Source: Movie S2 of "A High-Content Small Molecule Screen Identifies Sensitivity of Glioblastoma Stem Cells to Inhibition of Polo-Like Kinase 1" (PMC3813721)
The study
The authors grow human glioblastoma-derived neural stem (GNS) cells and genetically normal human foetal neural stem (NS) cells as adherent monolayers, film them live, and compare their responses to a library of 160 kinase inhibitors, including J101 (JNJ-10198409, sold as a PDGF receptor inhibitor; library dose 100 nM).

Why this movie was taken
It is one of four movies (S2 to S5) pairing normal NS cells (CB660) and GNS cells (G7), each with DMSO (solvent) or J101. This one shows CB660, a karyotypically normal foetal forebrain line. S2 and S3 share one caption, "DMSO and J101, respectively", so from file order this should be the DMSO control; no label in the frames shown confirms it. Single panel, grey-scale phase contrast, no fluorescent marker. In the screen, images were taken hourly for 3 to 6 days on an Incucyte system; the interval and length of this movie are not stated, and no clock or scale bar is visible.

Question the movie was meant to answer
How do normal neural stem cells behave over time in this condition, including their growth, shape and divisions, for comparison with the other three movies?

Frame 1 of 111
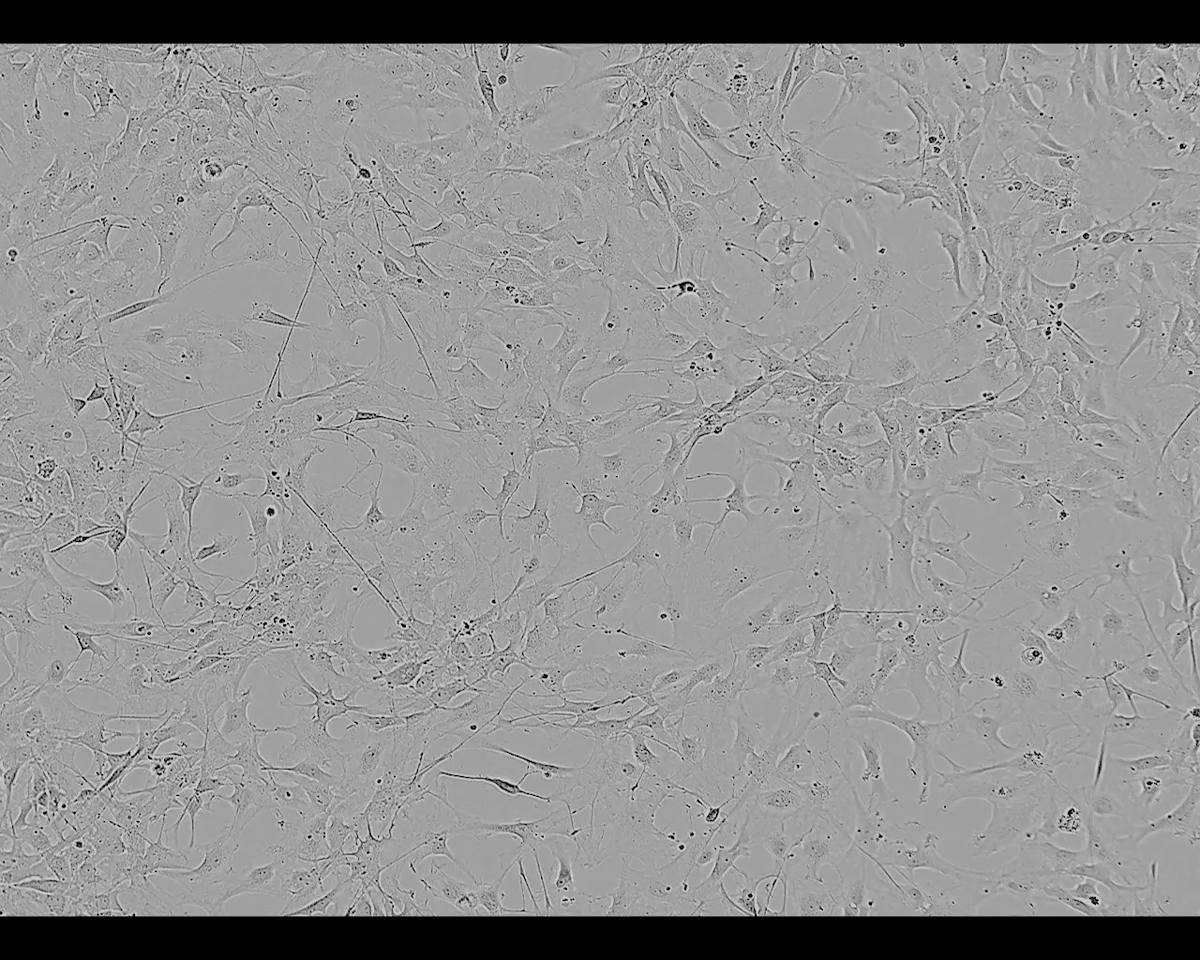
Human foetal forebrain neural stem cells (CB660) grow here as an attached monolayer. From other work, such cells self-renew under EGF and FGF2 on a laminin-type substrate: integrins and actin keep them spread, microtubules support their long processes, and each cell rounds up to divide before its daughters respread. The experiment asks how a normal genome handles growth, shape and division, as a baseline against glioblastoma cells and against J101, a kinase inhibitor sold as blocking the PDGF receptor. File order suggests this is the solvent control, but nothing in the frame confirms it.

The culture is already well established and fairly dense. Most cells lie flat, with visible nuclei and thin lamellae that overlap their neighbours, while others are spindle-shaped or star-shaped and send out slender processes, some spanning several cell widths. Cells crowd into loose, aligned strands around open patches of substrate, so there is still room to spread and migrate. Adhesion therefore looks sound across most of the layer. A scattering of compact, dark or grainy, vacuole-filled bodies probably marks stressed or dying cells and their remnants, a background present from the start. The few round cells could be dividing or dying; only their later fate, two daughters or fragments, can tell.

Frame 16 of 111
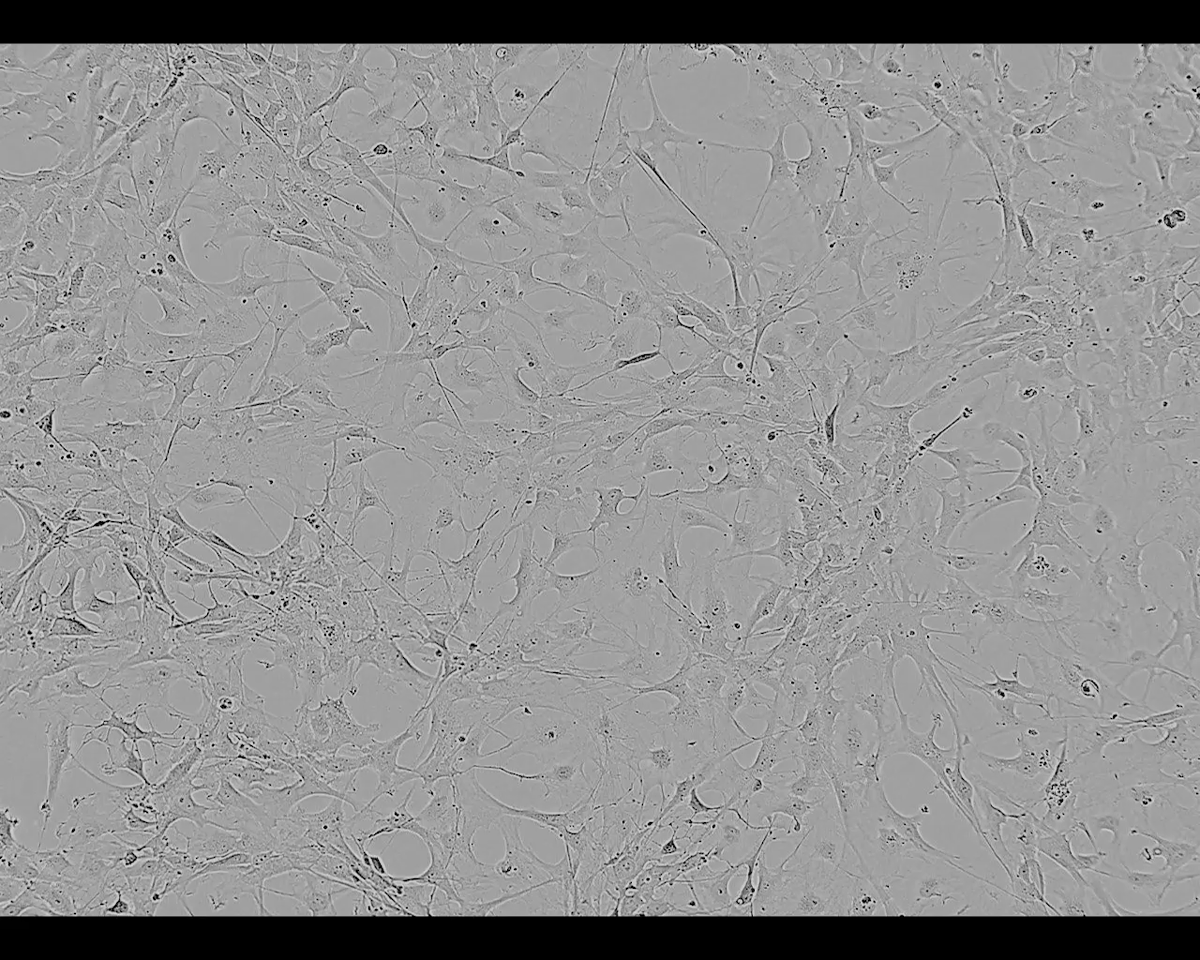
The neural stem cells are rearranging their monolayer by migration while staying attached. Most cells and the gaps between them no longer match their starting layout: open patches have closed in some places and opened in others, for example amid the left-hand strands, where cells now bunch and stretch around a cleared area. Crowded strands persist as a pattern even as their members shift. Probably, actin-driven protrusion and integrin turnover move each cell, while myosin pulls in its rear and contact with neighbours aligns it. Some spindle cells carry long, straight processes, which may serve as leading or trailing extensions.

In the left-hand region, a large rounded cell appears by frame 6 and is no longer evident there by frame 9. That brief rounding suits mitosis, but I cannot identify two daughters, so detachment or death remains possible. Cell density has not clearly risen, and the compact, grainy bodies remain scattered without an obvious wave of death. So far, motility is far easier to see than growth.

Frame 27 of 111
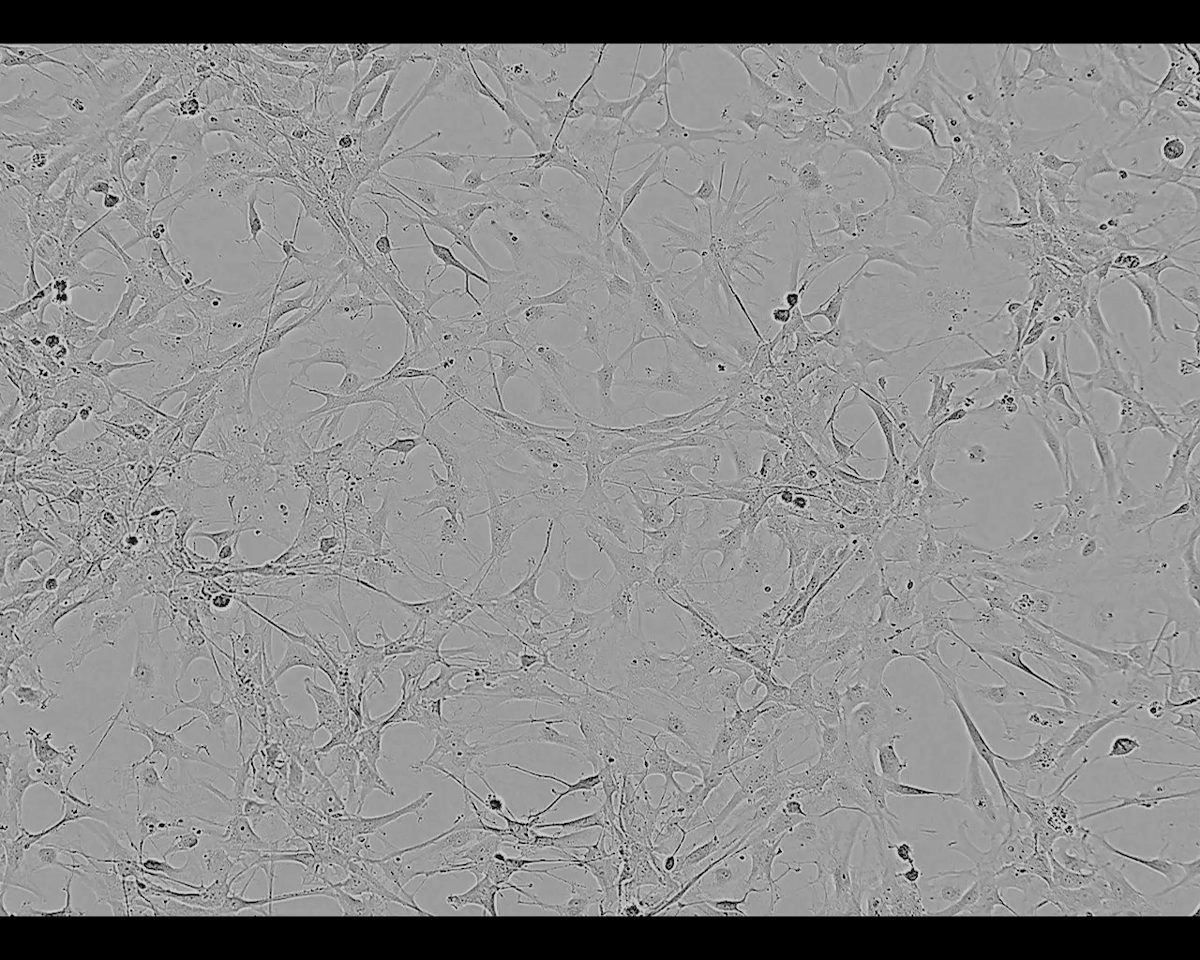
The neural stem cells are now visibly dividing as well as migrating. More cells have rounded up than at frame 16, and several appear as tight pairs of similar-sized spheres. One pair beneath the left-hand strands is present at frame 25 and gone by frame 27, with no obvious debris left behind. Other pairs stand near the centre and lower edge at frame 27. Matched size and brief duration fit sister cells just after cytokinesis, which makes division a better reading than death for such pairs, although I cannot follow each one through respreading. Probably, CDK1-driven adhesion loss and cortical actomyosin tension round the cell, and integrin adhesions then rebuild as the daughters flatten.

Their neighbours keep remodelling the layer: cells have moved into the left-hand cleared area and narrowed it, while a wider one has opened right of centre. Clumped, grainy bodies persist, so some loss probably continues. Net growth still cannot be judged without counts.

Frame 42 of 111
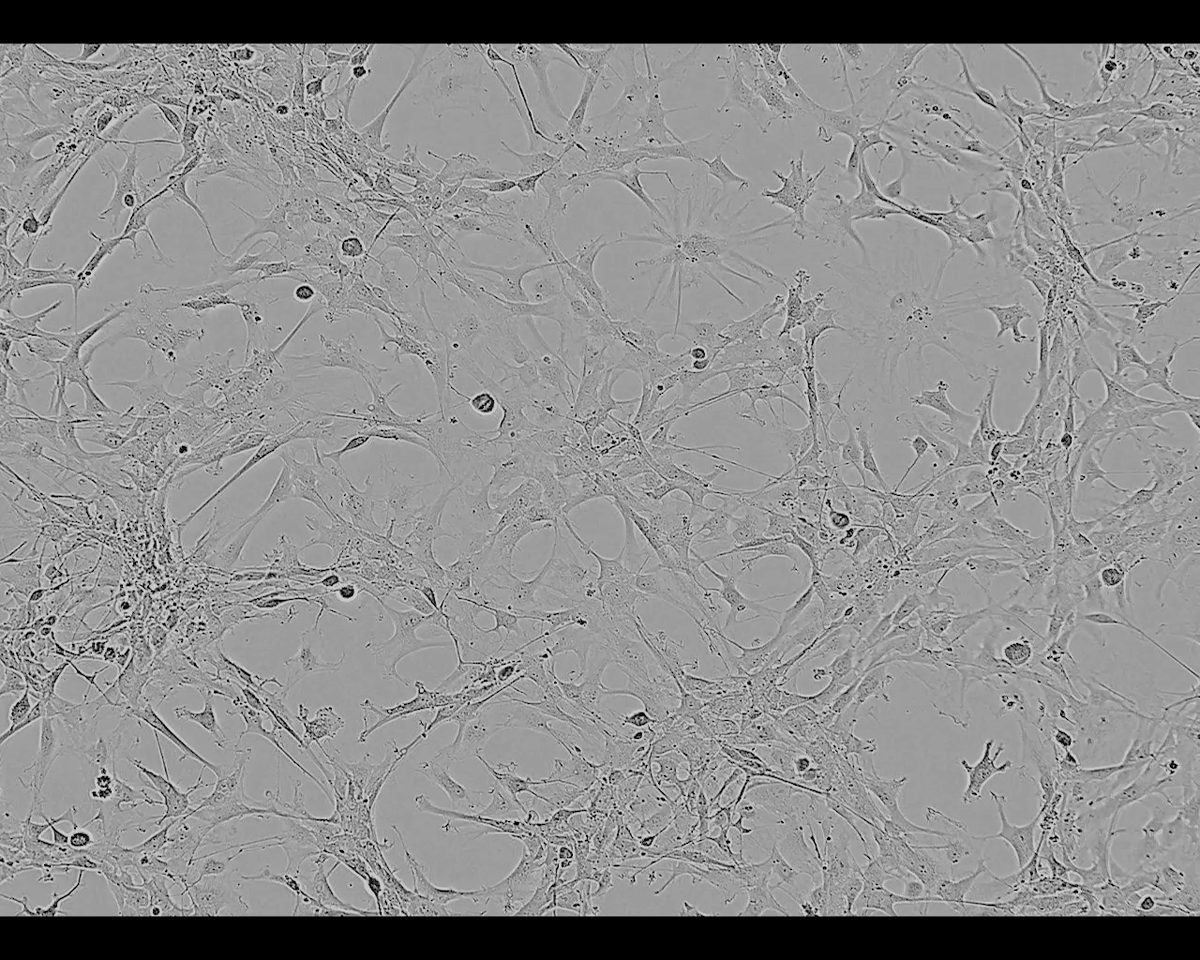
The neural stem cells keep dividing while the layer draws into a network of strands, and one division can now be followed. In the upper-left open patch a large rounded cell stands alone at frame 29. By frame 32 two touching, similar-sized spheres occupy the same spot, and by frame 35 neither remains round there, with no obvious debris. That sequence fits mitosis, cytokinesis and prompt respreading, and it strengthens the division reading. New rounded cells elsewhere keep replacing earlier ones, so divisions are unsynchronised.

On the left, cells gather into a denser hub with processes running outward, and the neighbouring gaps have smooth, concave margins. Those arcs suggest cells pulling between adhesion sites, probably through actomyosin, combined with cell-cell attraction.

Two broad, flat cells in the upper centre and right display thin radial processes and have moved little. They may be more differentiated or senescent; phase contrast cannot tell. Fragmented clusters at lower left suggest some continuing death, so net growth remains uncertain.

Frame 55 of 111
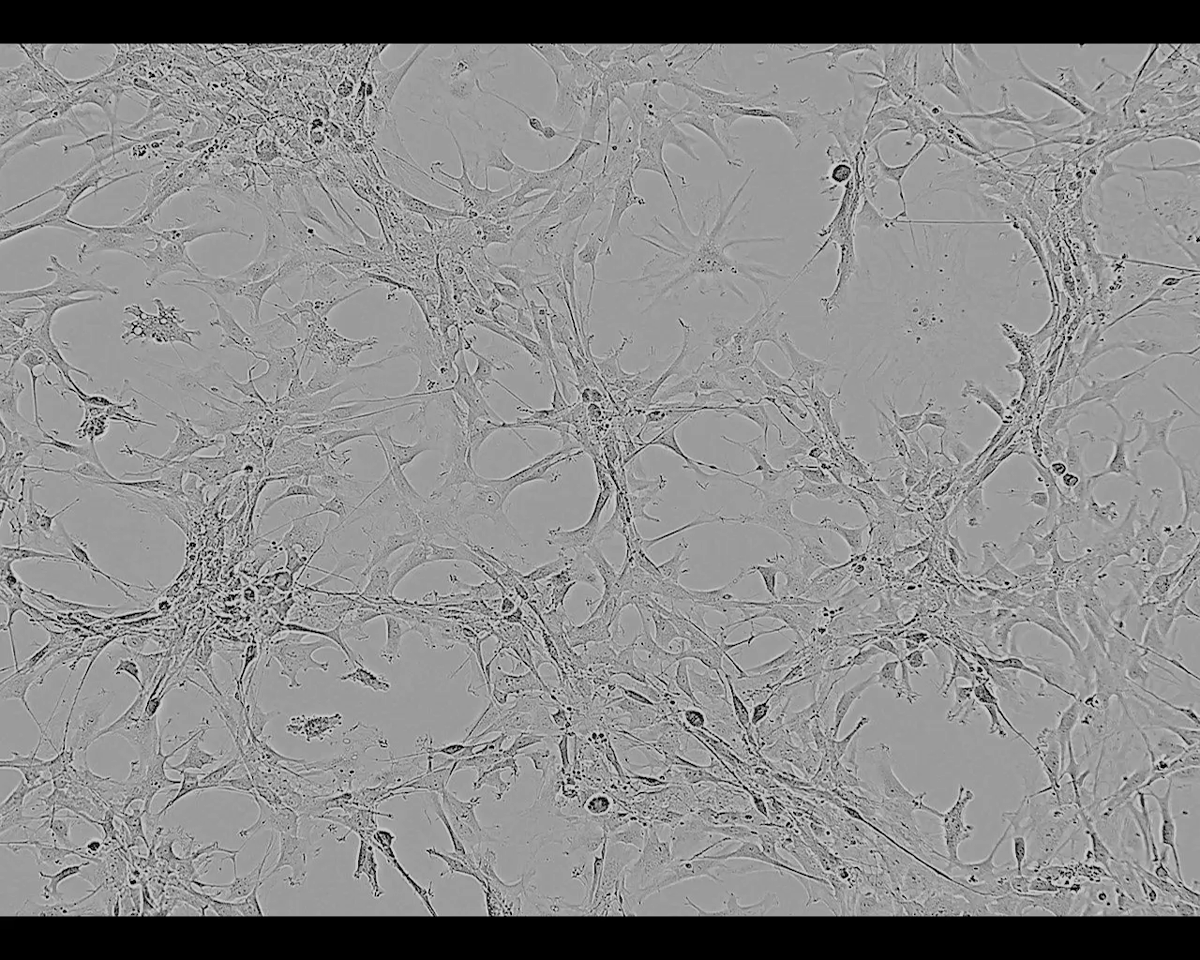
The neural stem cells are condensing into a coarser network: they gather into thicker cords, and large clearings grow from about 6% of the field at frame 42 to 8 to 10% at frames 46 to 55. The left-hand hub stays compact, a cord has sharpened through the centre, and on the right cells have drawn into a smooth arc around a widened opening. Links also fail: the chain of cells hanging between the two broad, flat cells reaches the layer below at frame 49 but ends freely by frame 55. Probably, cell-cell adhesion and actomyosin tension pull neighbours together while migration feeds cells into the cords; proliferation alone would tend to fill the spaces. The two broad, flat cells stay put as others withdraw, so they seem more firmly anchored or less motile.

Division continues alongside. Rounded cells are most common around frames 46 to 49, and a matched pair right of the hub at frame 49 is gone by frame 51, consistent with sisters respreading. Fewer are rounded at frame 55, but counts fluctuate too much to call a slowdown.

A few isolated cells have ragged, spiky outlines. One below the hub stays intact from frames 51 to 55, suggesting partial retraction rather than fragmentation. The lower-left cluster I linked to death at frame 42 vanished by frame 44, so it was weak evidence.

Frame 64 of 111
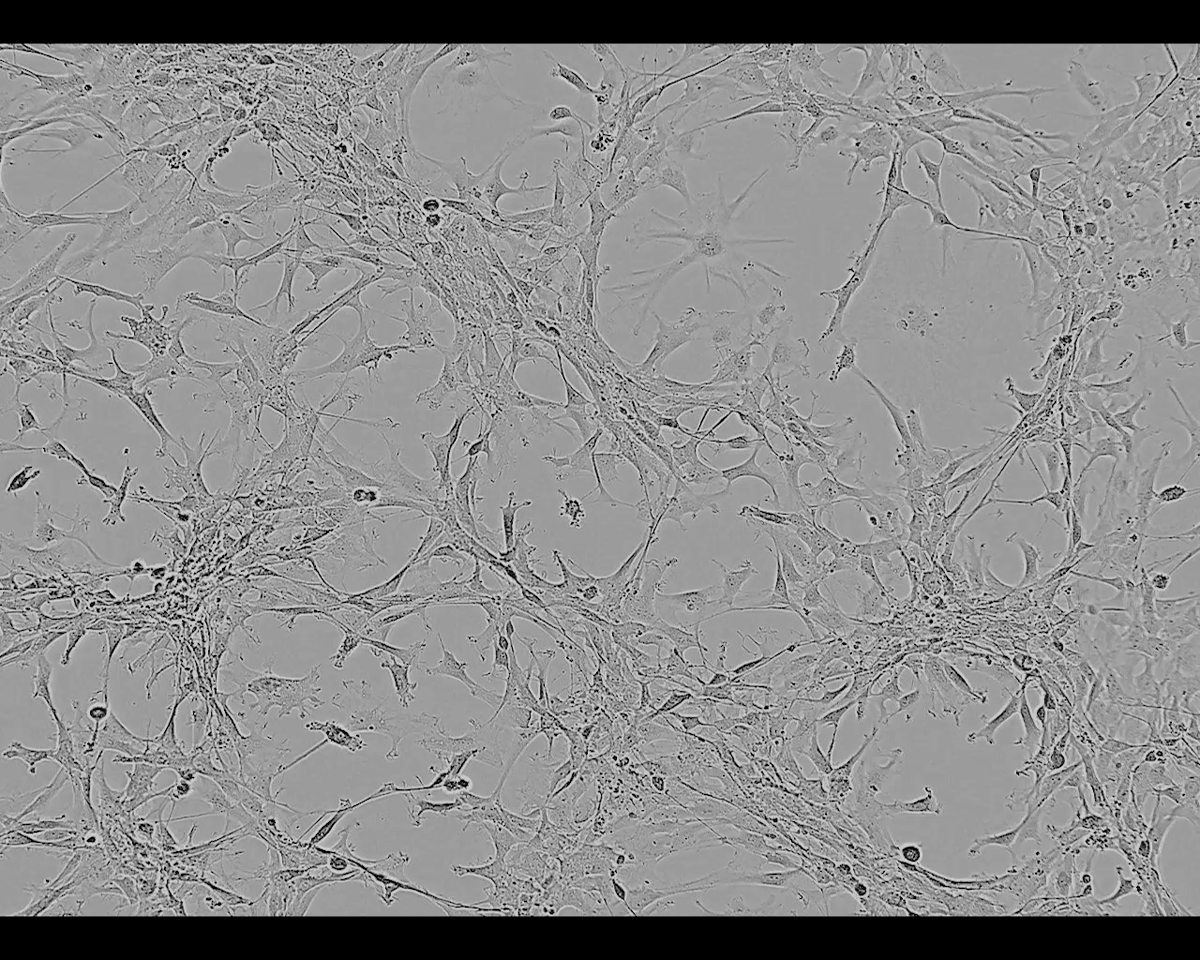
The neural stem cells keep rebuilding the network rather than simply tightening it. The left-hand hub persists, but the central cord beneath the upper-left strand comes apart, merging the clearings beside it, and cells right of centre converge into a second hub with strands radiating outward. The smooth arc on the right loosens. Cords are therefore temporary, probably a shifting balance between cell-cell pulling, substrate grip and migration. The two broad, flat cells still hold their places.

Division continues: a matched pair on the central cord at frame 57 is gone by frame 59, and new pairs stand in the upper-left strand, above the hub and below it at frame 64.

Just below the hub, a dark, round cell at frame 59 sits within a thin skirt at frame 61, and a single flat cell lies there by frame 64. It probably respread, so rounding alone proves neither division nor death. The ragged cell nearby extends new arms, then apparently shifts with a long process attached, supporting reversible retraction.

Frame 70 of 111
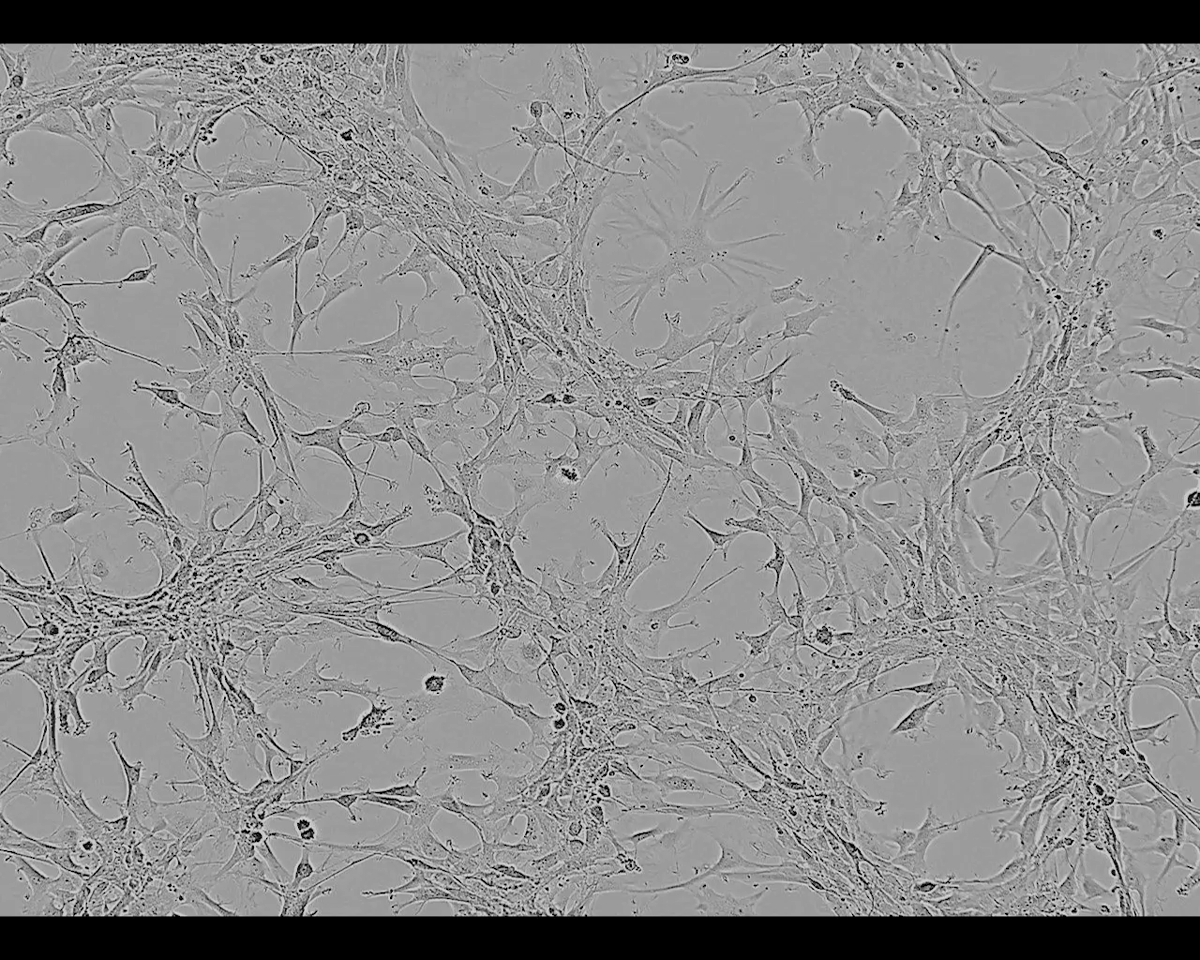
The neural stem cells are still coarsening their network by letting weak bridges go. Upper right, the cord hanging between two clearings shortens from frame 64 to 66 and is gone by frame 70, so the openings merge; its cells probably lost substrate grip and were drawn back by actomyosin. Beneath the left hub, the packed strand loosens into separate cells, while the strand toward the centre stays taut. The upper-centre flat cell holds its place but has rearranged its arms, so it is not inert; the second is now hard to make out.

The three pairs I noted at frame 64 are gone by frame 66, consistent with respreading, and new pairs appear at frame 70. The ragged cell right of the hub becomes compact and two-lobed at frame 66, still tethered by its long process, but is a single ragged cell again at frame 68. With no second cell added, reversible rounding fits better than division. A ragged central cell becomes a smooth sphere at frame 68, then an irregular clump at frame 70; its fate is undecided.

